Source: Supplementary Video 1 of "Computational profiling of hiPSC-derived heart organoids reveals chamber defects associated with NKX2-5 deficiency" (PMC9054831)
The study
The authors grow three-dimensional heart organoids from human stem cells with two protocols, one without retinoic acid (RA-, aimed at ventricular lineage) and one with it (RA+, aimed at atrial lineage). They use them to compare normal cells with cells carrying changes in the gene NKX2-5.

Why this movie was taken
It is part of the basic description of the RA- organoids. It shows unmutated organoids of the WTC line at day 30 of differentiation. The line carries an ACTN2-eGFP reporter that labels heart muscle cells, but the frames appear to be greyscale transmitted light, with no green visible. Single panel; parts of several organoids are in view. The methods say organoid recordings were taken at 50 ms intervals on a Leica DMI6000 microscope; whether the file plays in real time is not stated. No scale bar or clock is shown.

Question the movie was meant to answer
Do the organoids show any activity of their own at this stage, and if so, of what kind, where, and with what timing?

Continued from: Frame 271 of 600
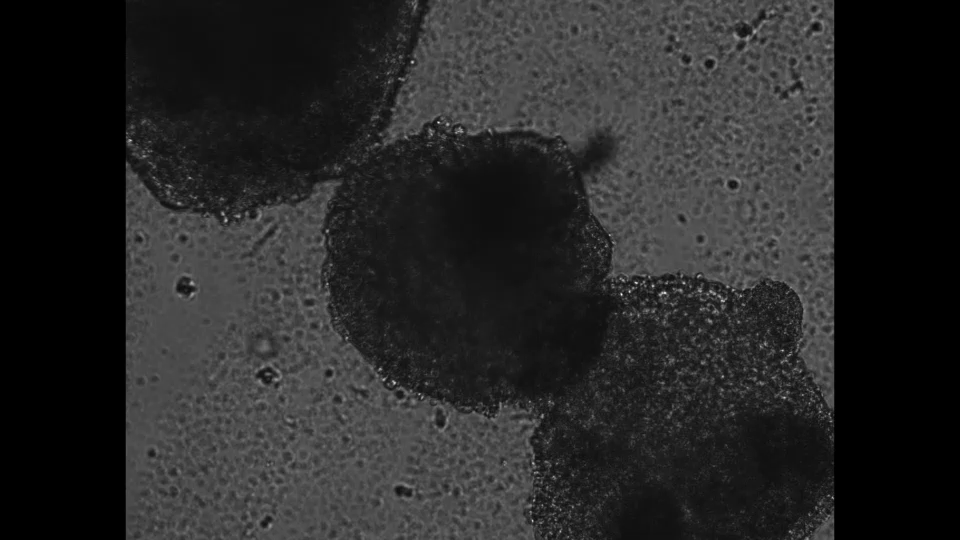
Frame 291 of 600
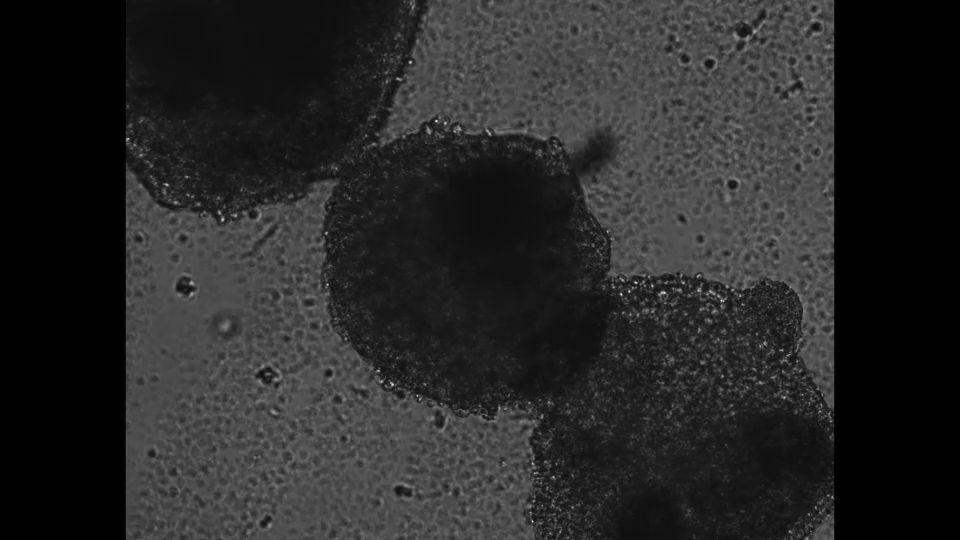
The central organoid's muscle completes its fifth relaxation and enters diastole, with no sixth beat by frame 291. The shoulder and the dense core beneath it are still moving inward between frames 271 and 274, widening the granular rim over the core. They settle slightly further to about frame 281, leaving only a faint creep. Frame 271 therefore caught the release partway, and most of the shape recovery took two or three recorded images, about 0.1 to 0.15 s if images are 50 ms apart, as after the earlier beats.

As calcium falls and cross-bridges detach, the compact muscle probably lengthens and draws back from the rim, which is likely softer and partly passive. The opposite flank's tissue slides back over the same frames, so it shares the relaxation. The upper neighbour swings back too, and the lower neighbour returns by its much smaller amount. At the established pace, the next central beat should start near frame 310.

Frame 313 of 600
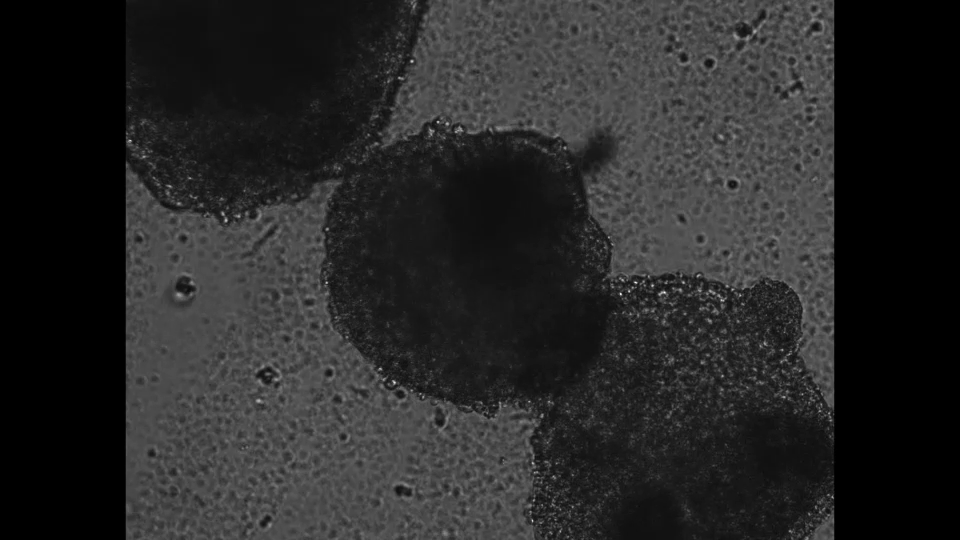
The upper neighbour's rim twitches again between central beats, so its own activity now looks repeated. Its tissue draws together from about frame 290, peaks near frame 295 and relaxes by about frame 301, while the central organoid lies still. The pattern is the one seen near frame 184, about 111 frames earlier. Muscle with its own pacemaker is the likeliest cause, since the central tissue does not pull at this time; tissue outside the view could still contribute.

The central organoid's muscle then contracts a sixth time at about frame 313, close to the predicted time. It rests through frame 312. In frame 313 the lower margin has already pulled most of the way in, the flank notch has deepened and the shoulder is about a third out. This interval is about 63 frames, and the five so far average near 60, about 1 s or 60 beats per minute if each recorded image, three file frames, stands for 50 ms. The dense core moves toward the shoulder and the granular rim above it thins, the reverse of the last release.

The neighbour's twitch came about 18 frames before this beat and did not set it off at once. The lower neighbour stays nearly still.

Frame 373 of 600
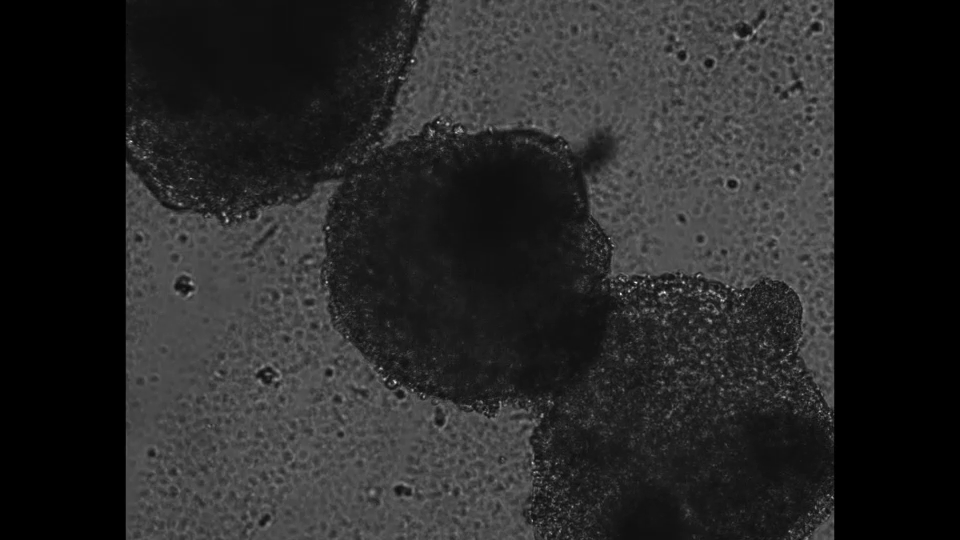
The central organoid's muscle completes its sixth contraction, rests and contracts a seventh time, so the spontaneous rhythm persists without visible slowing. The shoulder is rounded by about frame 319 and stays so through frame 333. By frame 343 the dense core has drawn back and the granular rim above it has widened again; that resting shape holds through frame 369. The seventh beat starts at about frame 370, and by frame 373 the core has moved toward the shoulder and the rim has thinned.

The sixth shortened state again lasted about seven recorded images, near 0.35 s if images are 50 ms apart. The interval to the seventh is about 57 frames, and the average over all six is 60, near 1 s or 60 beats per minute. The same regions deform in each beat, probably because one leading site repeatedly recruits coupled muscle, although mechanical constraints could also preserve the pattern.

The upper neighbour swings with both beats, mostly as one piece, and shows no separate twitch between them. The lower neighbour shows no movement of its own.

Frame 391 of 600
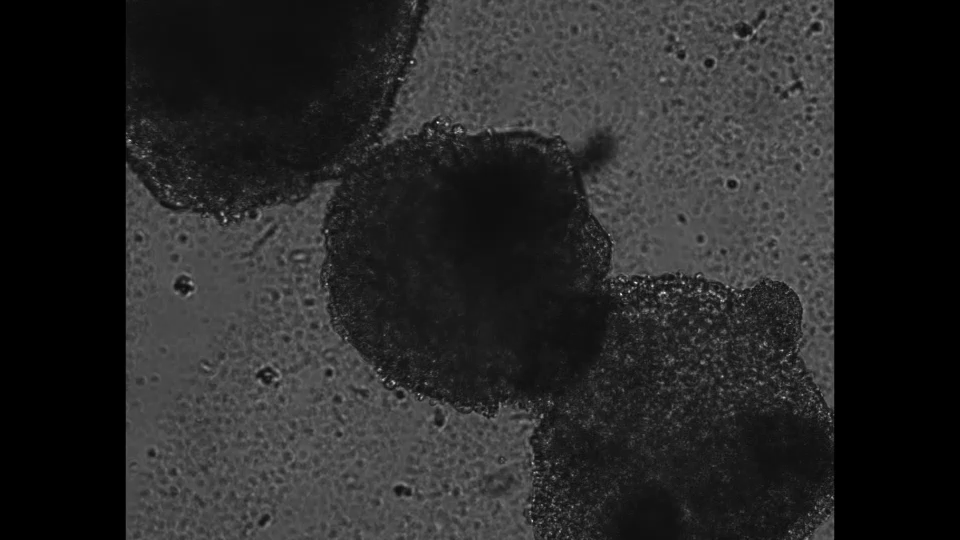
The central organoid's muscle holds its seventh contraction and then releases abruptly, as in earlier beats. The shoulder stays rounded and the notch deep through frame 388; by frame 391 the core is about halfway back, the notch is flattening and the opposite flank's tissue has begun to slide outward. With onset near frame 370, the shortened state lasted about seven recorded images, near 0.35 s if images are 50 ms apart.

Release gives a second timing mark: from the fourth beat to the seventh it averages about 60 frames per cycle, matching the onset rhythm. Contraction length is almost constant from beat to beat, so the small timing differences come mainly from when each beat starts. That would put the variation in the diastolic drift of the leading cells more than in how long calcium stays high. The steady hold still favours one prolonged twitch. The upper neighbour swings with the beat and starts back with it, with no separate twitch here, and the lower neighbour barely moves.

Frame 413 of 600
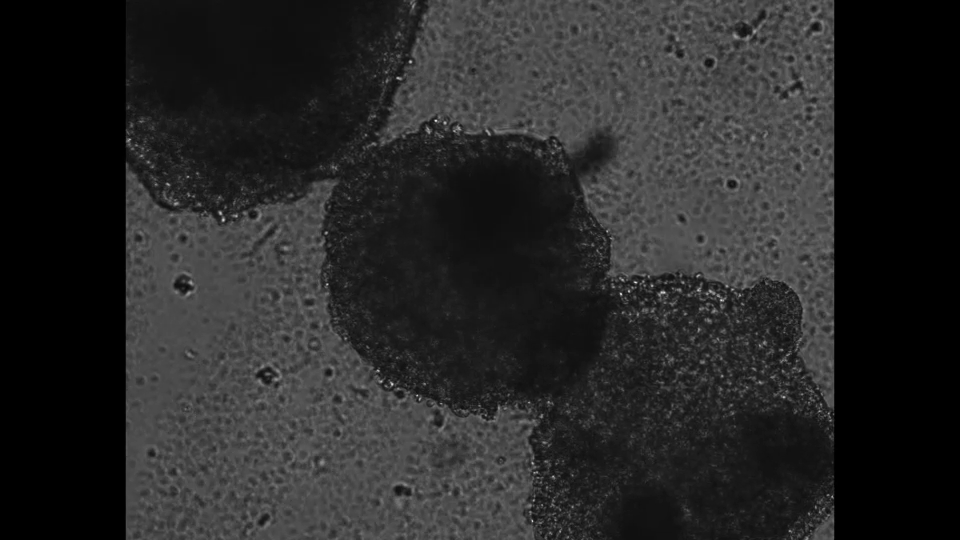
The central organoid's muscle completes its seventh relaxation and enters diastole, with no eighth beat by frame 413. By frame 395 the shoulder and dense core have drawn further inward, widening the granular rim over the core. Only slight settling follows, to about frame 400, and the outline then holds. Most cross-bridges have probably detached, leaving late calcium removal or viscous creep to account for the small tail. Seven beats leave no obvious residual shortening, which argues against calcium accumulating enough to keep the muscle partly contracted.

The upper neighbour swings back with the release and then, while the central organoid rests, twitches on its own from about frame 409, reaching its largest deformation near frame 412. The pattern repeats those near frames 184 and 295, and the gap has grown slightly, from about 111 to 117 frames, or 1.85 to 1.95 s if each recorded image, three file frames, stands for 50 ms. This probably reflects a slower pacemaker in the neighbour, running at roughly half the central rate. The lower neighbour stays still. At the central pace, the next beat should start near frame 430.

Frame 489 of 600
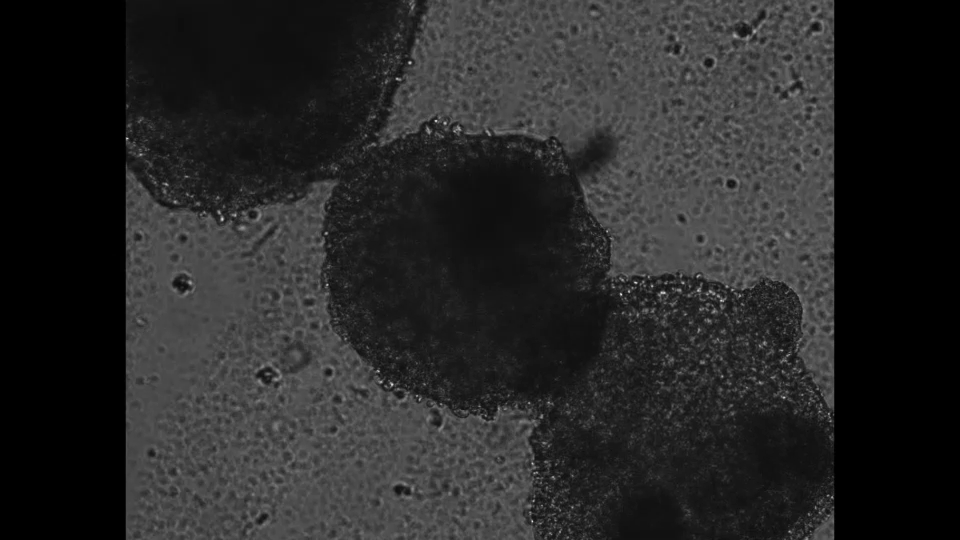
The central organoid's muscle contracts an eighth time and returns to rest, so its spontaneous rhythm holds. It is in diastole to frame 429 and starts at about frame 430. By frame 438 the shoulder is rounded, the notch is deep and the dense core has pushed toward the rim; at frame 451 release is under way and by about frame 457 it is nearly complete. The average over seven intervals is 60 frames, near 1 s or 60 beats per minute if each recorded image, three file frames, stands for 50 ms. Such stability probably reflects one leading group of cells repeatedly reaching threshold, without marked fatigue or acceleration.

The organoid then rests without any extra twitch to frame 489. The restored outline again shows no obvious residual shortening, so calcium clearance probably keeps pace with entry.

The upper neighbour's own twitch dies away by about frame 421, some 9 frames before the central beat starts, so it did not set that beat off at once. The neighbour later swings with the central beat and then rests, and the lower neighbour shows no movement of its own. A ninth central beat is due near frame 490.

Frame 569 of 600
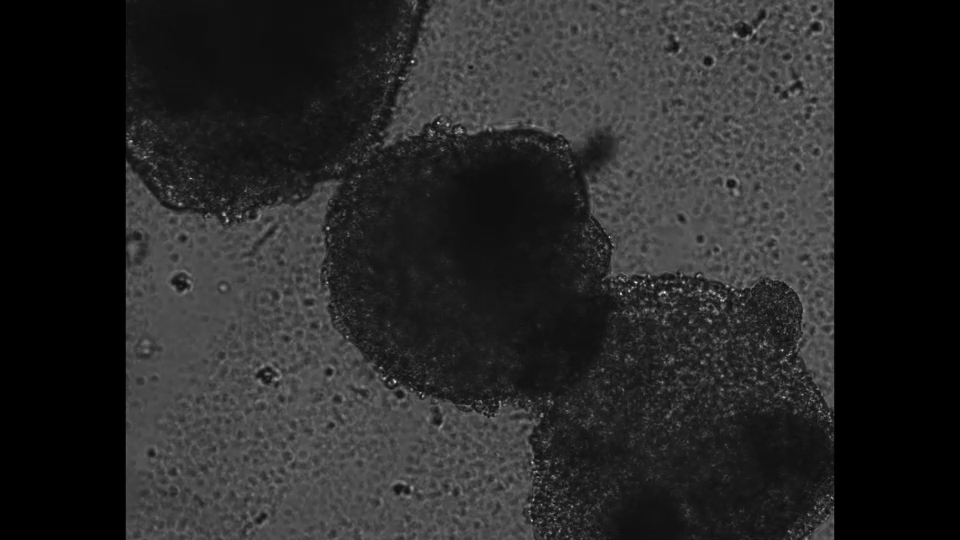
The central organoid's muscle completes a ninth contraction, rests and contracts a tenth time, so its pacemaking cells still keep time late in the recording. The ninth beat starts at about frame 490; the shoulder is rounded and the notch deep at frame 509. Both have largely relaxed by frame 517, and after some slow settling the resting shape holds through frame 549. The tenth beat begins at about frame 550 and is still held at frame 569, in line with earlier beats.

Across nine intervals the rhythm averages about 60 frames, near 1 s or 60 beats per minute if each recorded image, three file frames, stands for 50 ms. Such constancy suggests that ion-channel recovery and calcium reloading finish comfortably within each diastole, without clear fatigue.

The upper neighbour swings with both beats, fitting a passive pull. Between them it twitches on its own from about frame 532 to frame 541, peaking near frame 535, again while the central organoid rests. The gap since its last twitch is about 123 frames, longer than before, so its slower rhythm is slackening while the central one is not. The two are therefore not paced by one source. The lower neighbour stays nearly still.

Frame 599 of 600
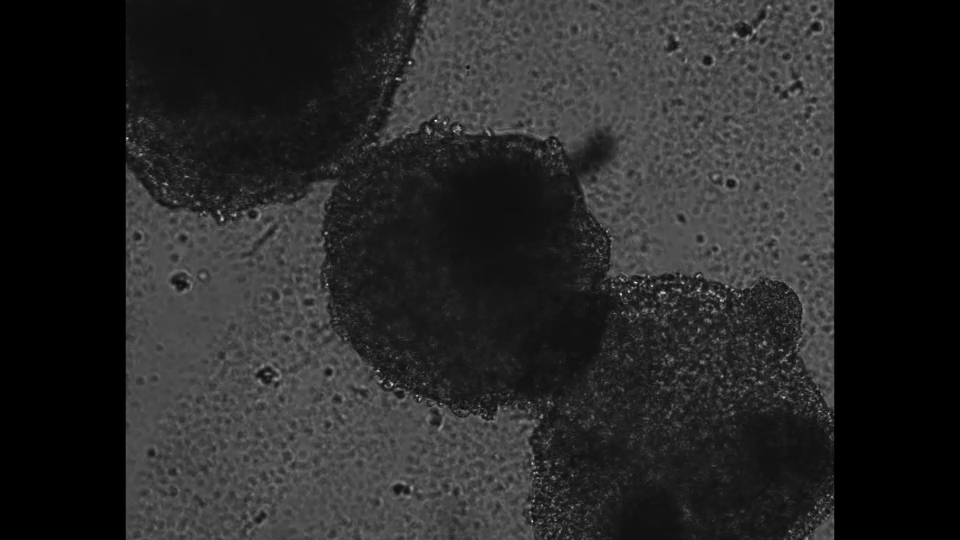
The central organoid's muscle releases its tenth contraction and ends the recording in diastole. The dense core has largely drawn back from the shoulder by frame 574, widening the granular rim and flattening the notch. Slight settling follows to about frame 584, then the outline holds. This beat's shortened state lasted about seven recorded images, near 0.35 s if images are 50 ms apart, like earlier ones. Releases from the fourth beat to the tenth average about 60 frames, matching the onsets, so probably neither the firing rate nor calcium clearance drifts appreciably. An eleventh beat would fall after the recording ends.

The upper neighbour swings back with the release, while the lower neighbour stays nearly still. The movie therefore shows rhythmic, apparently spontaneous beating of the central organoid, near 60 beats per minute if each recorded image stands for 50 ms, with widespread, near-synchronous shortening. It also shows the upper neighbour deforming on a slower schedule of its own, which argues against a shared pacemaker. It does not locate either pacemaker or identify the chamber type, and it leaves open whether any weak electrical contact exists between the organoids.

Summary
The central organoid works as spontaneously active, mechanically coordinated heart muscle. Probably one leading cell group reaches threshold, gap junctions spread the excitation, and calcium-activated myosin shortens the tissue. The muscle contracts ten times, starting near frames 10, 70, 127, 190, 250, 313, 370, 430, 490 and 550. Onsets average 60 frames apart, with intervals of roughly 55 to 63 frames. The file shows each recorded image three times, so 60 frames are 20 images: 1 s, or 60 beats per minute, if images were taken 50 ms apart.

In each beat the lower margin draws in and the flank notch deepens first, and the shoulder rounds outward about one image later. Displacements reach about 2 per cent of the organoid's diameter. The muscle stays shortened for about seven images, near 0.35 s, then releases over two or three images with a small slow tail. Falling calcium and elastic recoil probably drive the return. The organoid ends at nearly its starting shape.

The upper neighbour swings with every central beat, nearly as far as the shoulder moves and mostly as one piece. It also twitches by itself near frames 184, 295, 412 and 535, while the central organoid rests, and an extra deformation of the same pattern overlaps the second central beat near frame 79. The lower neighbour follows the central beats by only about a tenth of the amount.

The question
The movie answers this largely. It clearly shows rhythmic contraction of the central organoid, with no stimulus described: compare rest at frames 1, 229 and 599 with contraction at 133 and 373. There are ten beats and no extra twitch of that organoid. Shoulder, notch, lower margin and opposite flank all change with the beat, so the mechanical response is widespread. The upper neighbour has weaker activity of its own, at roughly half the central rate; because part of it lies outside the view, an outside pull cannot be fully excluded. The lower neighbour shows none. The rhythm is steady in images, but its rate in seconds depends on the interval between them. Motion cannot locate the pacemakers, identify the chamber type or fully separate active shortening from passive strain.

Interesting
First, contraction length is much steadier than the interval. It varies by well under one image, while intervals vary by nearly one image on average; the third beat came early and a longer gap followed. Diastolic depolarisation may therefore vary more than the plateau. Confidence is moderate, with only ten beats. Voltage and calcium dyes, with L-type or pacemaker-current blockers, would test this.

Second, dense tissue pushes out at the shoulder and the granular rim thins, after the lower margin has already begun to retract. A muscle core may be squeezing a softer, partly non-muscle region outward. The motion is clear; the composition is a guess. ACTN2-eGFP strain mapping and stromal-marker staining would test it.

Third, the upper neighbour seems to keep its own time. Gaps between its twitches lengthen from about 105 to 111, 117 and 123 frames (about 1.75 to 2.05 s) while the central rhythm holds, so the two are not locked. In other work, directly touching cardiomyocytes fall into step within tens of minutes, and compressed cardiac spheroids can synchronise through mechanical linkage alone (PMC8313529). Here the swing with each central beat is probably passive, and neither strong pulling nor contact has merged the rhythms. Confidence is good that the movements are separate and moderate that they are the neighbour's own muscle. Calcium imaging across the contacts, before and after separating the organoids, would test it.

